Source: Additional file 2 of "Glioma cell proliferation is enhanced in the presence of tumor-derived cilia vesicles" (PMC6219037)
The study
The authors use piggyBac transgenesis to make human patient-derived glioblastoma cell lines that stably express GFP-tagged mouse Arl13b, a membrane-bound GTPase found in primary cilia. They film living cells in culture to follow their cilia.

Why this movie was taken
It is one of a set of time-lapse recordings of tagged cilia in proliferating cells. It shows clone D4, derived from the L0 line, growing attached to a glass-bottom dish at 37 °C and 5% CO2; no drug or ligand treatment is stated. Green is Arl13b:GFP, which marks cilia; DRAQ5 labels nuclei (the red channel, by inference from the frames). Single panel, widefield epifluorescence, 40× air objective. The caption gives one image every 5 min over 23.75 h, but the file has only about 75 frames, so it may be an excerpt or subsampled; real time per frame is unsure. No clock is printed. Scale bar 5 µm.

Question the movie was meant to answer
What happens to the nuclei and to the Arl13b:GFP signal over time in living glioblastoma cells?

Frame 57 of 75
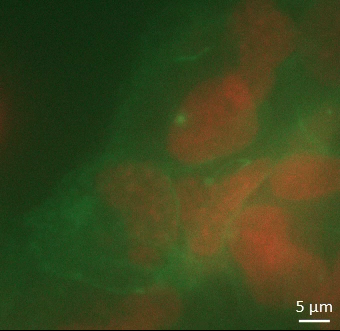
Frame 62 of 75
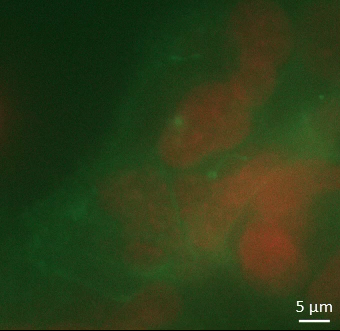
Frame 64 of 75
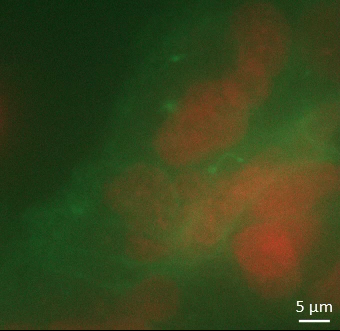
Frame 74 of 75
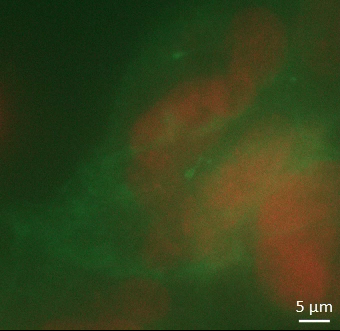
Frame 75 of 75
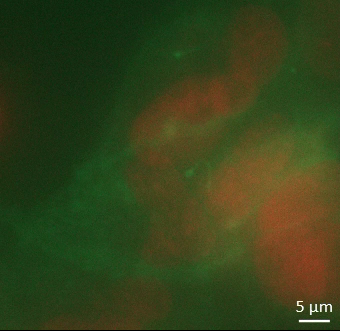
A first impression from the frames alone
The cilium-like arc has swellings at both ends and changing beads, possibly cilium budding or vesicle shedding. Seen: a thin bent Arl13b line links a bright swelling to a smaller distal bead. The distal bead is sharp in frames 64 and 68-72, the larger swelling elongates near 70-74, and the line looks beaded, then hooked. Known: cilia can form Arl13b-rich tip swellings and release ectosomes. Inference: the distal bead could be a forming ectosome or cargo pausing at the tip, and the larger swelling a ciliary pocket or basal membrane. A membrane tubule carrying vesicles would look alike. No bead is seen detaching.

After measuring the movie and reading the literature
New cilium with bright ends; no shedding seen
After one brain tumour cell divides, a daughter shows a thin, bent, cilium-like thread with a large bright knob and a small bright dot; the dot is at a fold in the thread in two early frames, its nature later is unsettled, and nothing is seen to bud off.

What could not be shown comes first. One focal plane without base, axoneme or actin markers cannot identify a vesicle. My own test of the idea that the small spot is a limb seen end-on came out negative: its brightness does not rise as the thread appears to shorten (rho 0.03, p = 0.91).

The first reader saw a thin Arl13b line with a swelling at each end and changing beads, and suggested budding. The line and the two bright bodies are real: the larger swelling stands 10-19 SD and the smaller spot 8-15 SD above background in nearly every frame from 56. The path between them shortens from 8.1 to 3.4 µm. The beads along the line exceed flanking background in only 3 of 19 frames, and the late elongation of the large swelling was already matched at frames 41 and 48.

The large swelling is one continuous spot that appears at the right daughter's nucleus at frames 22-23, as mitosis ends. The line comes into view at 55-56 while the swelling's flux falls from 1875 to 1058. I infer a new cilium tilting into focus. The authors' caption says that a cilium emerges from one daughter.

The small spot is not securely a tip. In frames 57 and 58 the thread turns back at the spot (0 of 200 random points as strong). In all, 5 of 19 frames show thread beyond it, and 14 do not. In frame 75 the spot is gone from its place and a 3.1 µm limb hangs from the bend, with a weak maximum at its end. A fold and a stable bead are about equally likely for the later frames.

Nothing is seen to leave: 0 of 20 frames contain a comparable free spot near it. The detector did find one true release, in Additional file 8, though on an easier dark background. Bulb-on-thread cilia occur in 5 of 5 other D4 movies, one with a second bead; I saw release in 2 of the 5. In Additional file 12 the bulb stayed attached for most of the movie before separating. The paper's live budding rate for D4 is about 2%.

Enlarged tips, tip vesicles and membrane growth caused by the transgene are in the source paper; swellings before fission and tip foci are reported elsewhere. This one cilium adds no new phenomenon. It is best read as an ordinary flexible cilium with a lasting bulb; budding is not supported within the window, and which end is the base stays open.

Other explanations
1. Stable, non-shedding bead at the tip or along the thread (about 45%). FOR: compact B in 67-73 (except 69, where a line goes beyond it), weak maximum at the limb end in 75, failed projection test, a second bead on a bulbed cilium in Additional file 3. AGAINST: B at a bend in 57-58.
2. Ectosome forming or shed (about 7%). FOR: D4 does this elsewhere. AGAINST: no gap or free spot here. The same detector on Additional file 8 gives 53 SD at the rim (frame 29), then a free 41 SD spot (frame 30); that is one positive control, off the cell on dark background, so easier than here. On Additional file 12 the detector was swamped by the scale bar and saturated bulb, so that release is by eye only. The movie ends at 75, so later release is untested.
3. A is the distal bulb and the far end the base (about 45%; orientation only, overlaps the others). FOR: Additional file 1 shows the D4 bulb opposite PCM1; the four examples in Fig. 5c have the bulb or vesicle at the tip. AGAINST: A is beside the nucleus from telophase, as a centrosomal base would be.
4. Ciliary pocket or basal membrane for A: possible, untested.
5. Plasma-membrane or endosomal tubule (about 5%): A's continuity since division and the caption speak against it; no marker excludes it.
6. Noise: rejected for A, B and the arc; accepted for most apparent beading.

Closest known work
PMC6219037 (opened; source) is nearest: same clone, post-mitotic cilium emergence in this movie, and enlarged tips and tip release in others. Left over: only the description of this one bent cilium with a second bright spot.
PMC8789910 (opened): NIH3T3 cilia swell and drop a tip vesicle after PIP2 synthesis; a vesicle appeared at about 61% of tips. Same: swelling. Differs: induced, and the vesicle separates.
PMC11724091 (opened): roughly 0.5 µm ARL13B or GPR161 foci at tips and bulges along the axoneme in RPE1 and MEF cells; ectocytosis is defined as visible separation of an ARL13B-positive segment. Same: spot size. Differs: nothing separates here.
PMC4393111 and PMC7873843 (title and opening only): cilium assembly after mitosis; midbody-remnant route.

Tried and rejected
Projection test (flux against visible path): no relation, so my first weight of 60% on a fold was cut to 45%. Limb beyond B: 2 of 19 frames in the first ray test, 5 of 19 in the second, which admits the folded side. Beading: above all flanks in 3 of 19 frames, rejected as established. Late elongation of A: rejected, earlier frames match it. Detached spot search: none, with one working positive control. Whole-field focus loss at 54-55: not favoured, another cilium stayed at 21 and 19 SD. Flux conservation at 54-55: not exact. A first run of the projection test returned nothing and was repeated.

